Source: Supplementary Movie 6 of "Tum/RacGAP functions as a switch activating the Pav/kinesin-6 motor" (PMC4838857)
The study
Centralspindlin is made of a kinesin-6 motor (Pav) and a GTPase-activating protein (Tum/RacGAP). The authors purify the full-length Drosophila proteins from insect sf9 cells and test, together and separately, what they do to microtubules in vitro.

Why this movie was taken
It belongs to an 'antibody lifting' version of the gliding assay, used to check whether the way the protein attaches to the glass affects the outcome. There are no cells. The coverslip is treated with dimethyl-dichlorosilane (DDS) and the buffer contains 0.2% Pluronic F127; anti-His antibody is put on the glass to catch His-tagged centralspindlin (both subunits co-expressed), unbound protein is washed out, and fluorescent microtubules with 1 mM ATP are added. The rods, shown in green, are microtubules; the motor is not labelled. In the paper's gliding assays the brighter end of a polarity-marked microtubule is the minus end; it is not stated whether these microtubules are marked. Single panel; frame interval and scale are not given.

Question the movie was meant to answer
How do microtubules behave over a surface where centralspindlin is held by antibody?

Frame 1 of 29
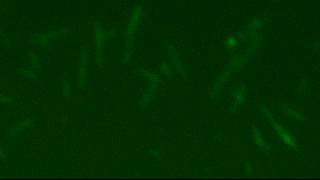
Centralspindlin, a complex of the kinesin-6 Pav and its partner Tum/RacGAP, is held here on a passivated coverslip by antibody to its His tag, and its motor heads can bind microtubules from solution. In dividing cells the complex helps bundle and organise the antiparallel microtubules of the central spindle. Kinesin-6 motors generally step toward the plus end using ATP, so heads fixed to glass should push a microtubule along with its minus end leading. Because the complex has paired heads and can crosslink, it might instead pin filaments or gather them together. Holding it by antibody rather than by direct adsorption tests whether the behaviour depends on how the protein meets the glass.

At this moment short, mostly straight microtubules lie along the surface, separate and in many orientations. Since Pluronic blocks nonspecific sticking, they are probably held by centralspindlin. A few touch or cross, including a bent-looking pair near the centre, which could be chance encounters or crosslinked filaments. Some are brighter along one part, notably the long one at lower right; that could be a minus-end mark or overlapping filaments, so polarity stays open. The compact bright spot is probably an aggregate. A single frame cannot show whether the motors are moving anything.

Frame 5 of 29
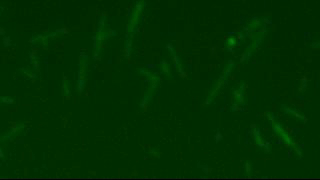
Surface-held centralspindlin is driving gliding: several microtubules advance along their own long axes by a fraction of their length, while others stay put. The movers head in different directions, two toward the top, others toward lower left or lower right, and the still filaments among them rule out flow or stage drift. This fits antibody-held Pav heads stepping on the lattice with ATP. Two filaments that overlapped at their ends near the aggregate glide apart, the lower one toward lower left by about a fifth of its length and the upper one toward upper right, and a gap opens between their tails.

The bent central pair and several short microtubules hardly move, probably because they are pinned by inactive or non-stepping complexes, or crosslinked.

The bright stretch on the long microtubule at lower right stays nearly in place while a dim end advances past it. It is therefore more likely an overlap between a moving and a stationary filament than a minus-end mark. By contrast, the bright portion of the upper central microtubule travels with it at the front, as a minus-end label would, though labelling remains unconfirmed.

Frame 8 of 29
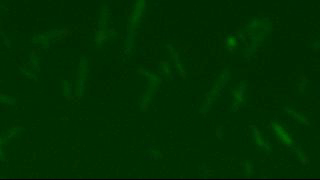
Antibody-held centralspindlin keeps pushing a subset of microtubules steadily in their established directions. The microtubule below the aggregate glides farther toward lower left, about a fifth of its length, while its neighbour withdraws toward upper right, so the gap between them widens. Opposite travel along nearly the same line fits opposite filament polarity on the same surface motors, though the polarity itself is not shown.

At lower right, the dim front advances by a similar distance and the dim tail slips into the bright stretch, which stays put. The rear half of the bright stretch grows brighter as the tail enters, by an amount close to the tail's own brightness, so a gliding filament is probably coming to lie over a stationary one. Whether the dim front and the dim tail belong to one long microtubule or to two is not yet clear.

In the upper left, a microtubule also slides past a short filament that it crosses without dragging it along. Others creep more slowly, and the bent central pair remains fixed, probably because the numbers of active and tethering complexes differ beneath each filament.

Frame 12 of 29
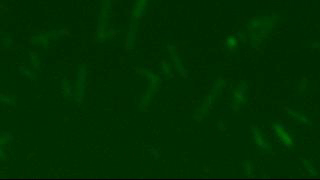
Centralspindlin keeps gliding the same microtubules in unchanged directions, and one has now slid clear of its stationary partner. At lower right, the dim leading microtubule separates from the bright stretch, leaving a gap, and travels on alone, so any crosslink holding it was broken or bypassed. It is less than half as long as the whole dim-ended span seen at the start, and the dim tail that entered the bright stretch does not come out. The bright stretch also keeps the extra brightness it gained. Two gliding filaments were therefore probably in line there, or one that broke: the leader has left, and the follower has stopped over the pinned bright filament, held by tethers or by a crosslink.

The microtubule below the aggregate advances by about a fifth of its length, while its neighbour glides the opposite way. Another at lower left is leaving the field, and one at mid-left creeps downward past a static short filament. Below the immobile cluster, a faint short fragment that had lain almost still begins to move upward. Such persistence without reversals among the long movers suggests each direction is set by filament polarity. The upper central microtubule still carries its bright segment in front, as plus-end-directed motors would if that marks the minus end. The bent pair remains fixed, so tethering still competes with gliding.

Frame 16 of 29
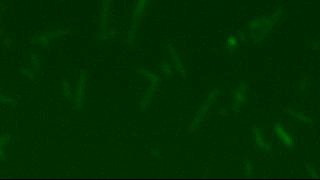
Antibody-held centralspindlin is still propelling the same microtubules along their own axes, at speeds that differ from filament to filament. The one below the aggregate advances by roughly a quarter of its length in small, even steps, without a stall or reversal. The mid-left one creeps downward past its static short neighbour at a little over half that pace. The faint fragment below the immobile cluster has sped up since its release and now outpaces the long mover, covering about one and a half times its distance. Meanwhile the short filament at right, which had advanced by about a third of its length since the start, has come to a halt. Such differences probably reflect how many stepping complexes, and how many that only tether, lie beneath each microtubule, and that balance evidently changes over time.

Near the aggregate, the opposite-going partner pushes its leading end farther toward upper right while the filaments beside it stay put. In the upper left, the gliding microtubule's tail draws up to the short filament it had crossed and nearly clears it, so contact again produces no lasting bundle. The movers stay straight, which suggests little resistance at their leading ends. The bent central pair and bright lower-right filament remain pinned, so gliding and tethering persist side by side.

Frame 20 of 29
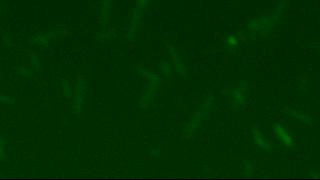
Centralspindlin continues to glide microtubules without reversals, and a very short one now moves much faster than the long ones. This faint fragment travels steadily upward beside the immobile cluster below the aggregate, covering more than twice the distance of the long microtubule next to it, which advances only about a fifth of its length toward lower left. A short filament probably spans fewer complexes, so fewer of them tether it and hold it back. Loose binding with some diffusion is also possible, but its consistent direction favours motor-driven movement.

In the upper left, the gliding microtubule's tail now clears the short filament it had crossed, which stays behind, so that contact was not a lasting crosslink. The upper central microtubule also advances, the mid-left one still creeps at about half the pace of the long mover, and the filament at lower left has nearly left the field. The bent central pair and the bright lower-right filament remain pinned, so tethering persists beneath some filaments even as motors beneath others stay active.

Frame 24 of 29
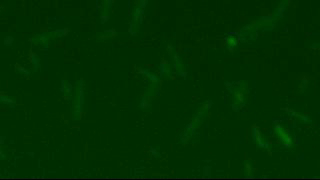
Centralspindlin keeps gliding its microtubules in the same directions and at nearly the same pace, so the ATP-driven motion shows little sign of running down. The long microtubule below the aggregate advances by another fifth of its length or slightly less, while the mid-left one still creeps at about half that rate. The upper-left mover opens a clear gap from the stationary short filament it once crossed. The dim microtubule that slid off the pinned one at lower right has now left the field, as has most of the lower-left filament.

A pinned filament can also be set free. Near the left edge, one of two short filaments that had met in a V and held still through the first half of the movie is now creeping away from its partner, which stays where it was. Its tethers have probably let go, or stepping heads beneath it now outweigh them.

The fast short fragment did the reverse: beside the cluster's upper left it now moves at about a third of its earlier speed. It was possibly slowed by tethers or crosslinks, so its earlier speed is weak evidence for a length effect.

The bent central pair, the immobile cluster and the bright lower-right filament hold their places. Long-lasting tethering thus persists beside gliding, and no new bundle forms in this interval.

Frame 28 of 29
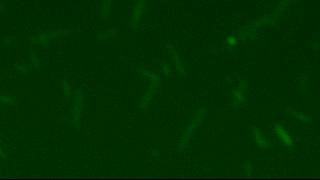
Centralspindlin is still gliding its microtubules at this late stage, so enough ATP and active Pav heads remain to drive motion. The long microtubule below the aggregate advances by roughly a sixth of its length toward lower left. The mid-left one now covers a similar distance downward, so its earlier half-speed was not a fixed property of that filament. It may have moved onto a patch with fewer tethers or more stepping heads. The tail of the upper central microtubule also continues toward the top edge. The short filament released near the left edge keeps drawing away from its static partner.

The faint short fragment separates slightly from the upper left of the immobile cluster, so it was probably not firmly crosslinked there, although its dimness makes tracking uncertain.

The bent central pair and bright lower-right filament stay pinned, and no new bundle appears. Over the movie, antibody-held centralspindlin supports persistent, directional gliding of some microtubules while tethering others. Direct adsorption to glass is therefore not required for its motor activity; in the study's companion movie without the antibody, microtubules only settle fleetingly on the same passivated surface.

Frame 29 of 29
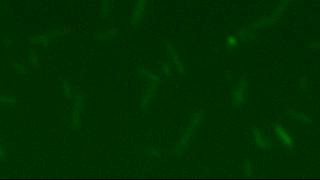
Centralspindlin is still pushing the long microtubule below the aggregate in the last frame. Both its ends shift together toward lower left, by somewhat less than a tenth of its length, so the whole filament is being translocated and is not growing or shrinking. The mid-left microtubule and the tail of the upper central one show only slight shifts in their established directions, too small over one frame to compare speeds.

The bent central pair, the bright lower-right filament and the cluster beside the long mover stay put, which again argues against drift. Beneath the movers, stepping Pav heads probably outweigh the complexes that only tether; beneath the pinned filaments the balance is probably reversed, although inactive protein or residual surface sticking could also hold them.

The movie ends with gliding still under way and no clear bundle, apart from the possible pair left stacked at lower right. It supports motor activity of antibody-held centralspindlin, but without confirmed polarity marks it cannot establish the direction of stepping.

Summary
Antibody-held centralspindlin turns ATP hydrolysis into microtubule gliding: fixed Pav heads probably step along the lattice and push filaments lengthwise, while non-stepping complexes tether others. Frame interval is unknown, so times are frame numbers. By frame 5 several microtubules are moving in different directions among stationary ones, which excludes simple drift. Between frames 1 and 29 the long microtubule below the aggregate travels about 1.4 times its length, without reversing. Its former neighbour moves the opposite way, and the mid-left microtubule covers about its own length, faster late than early. At lower right, a short dim microtubule slides off a bright pinned one by frame 12, while a second dim one that entered the bright stretch by frame 8 does not come out. In the upper left, another clears a short filament by frame 20. A few short filaments change state, starting or stopping partway through. The bent central pair and bright lower-right filament stay pinned throughout. Gliding continues to the end, somewhat slower for the long filament after frame 16.

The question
Over antibody-held centralspindlin, some microtubules glide persistently along their axes while others stay bound without moving. The movie answers this clearly as a description: frames 1, 8, 16, 24 and 29 show it best, through the long mover, the mid-left filament and the pinned neighbours. It has no internal control, but the study's companion movies help. Without the antibody, few microtubules touch the same passivated surface and they do not stay (Movie 5), so the antibody is the main attachment. With antibody-held Pav alone, bound microtubules stay almost motionless (Movie 7), so gliding here probably depends on Tum/RacGAP. Adsorbed centralspindlin also glides microtubules (Movie 1), so the way it is attached does not decide whether it is active. No speed can be compared, since scale and frame interval are not given. Stepping direction stays open in this movie: the one candidate mark leads, as bright ends do in Movie 1 and as expected for plus-end-directed motors (worm kinesin-6 on antibody, PMC4395295), but labelling is unconfirmed.

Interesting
1. Microtubules switch between tethered and gliding states. The short filament at right advances by about a third of its length, then stops by about frame 13. A short filament near the left edge stays still until about frame 16, then creeps away from its static partner by nearly half its length. A faint fragment below the cluster barely moves before frame 8, travels upward faster than the long mover between frames 12 and 20, then slows. Confidence is good for the first two and moderate for the fragment, which is dim. The tethers could include Pav lacking its partner, a guess prompted by Movie 7. Varying the Tum to Pav ratio while tracking pauses would test this.

2. Contact has two outcomes. Filaments slide apart at the upper left by frame 20 and, for the leader, at lower right by frame 12. The follower at lower right instead seems to stop over the bright pinned filament, whose rear half stays brighter afterwards. That could be crosslinking by centralspindlin or separate tethering to the glass. Confidence is good that the departing filament is too short to account for the whole dim span seen at first, less for the cause. Polarity-marked, two-colour pairs would test whether only antiparallel contacts hold.

3. Near the aggregate, the opposite-going microtubule becomes part of a long, curved, nearly continuous signal by frame 24. Its steady travel predicts that its tail should just have reached the end of a neighbouring filament by then, so an end-to-end meeting is more likely than bending or a bundle. Confidence is moderate, because the signals are dim and merge; two-colour microtubules would settle it.

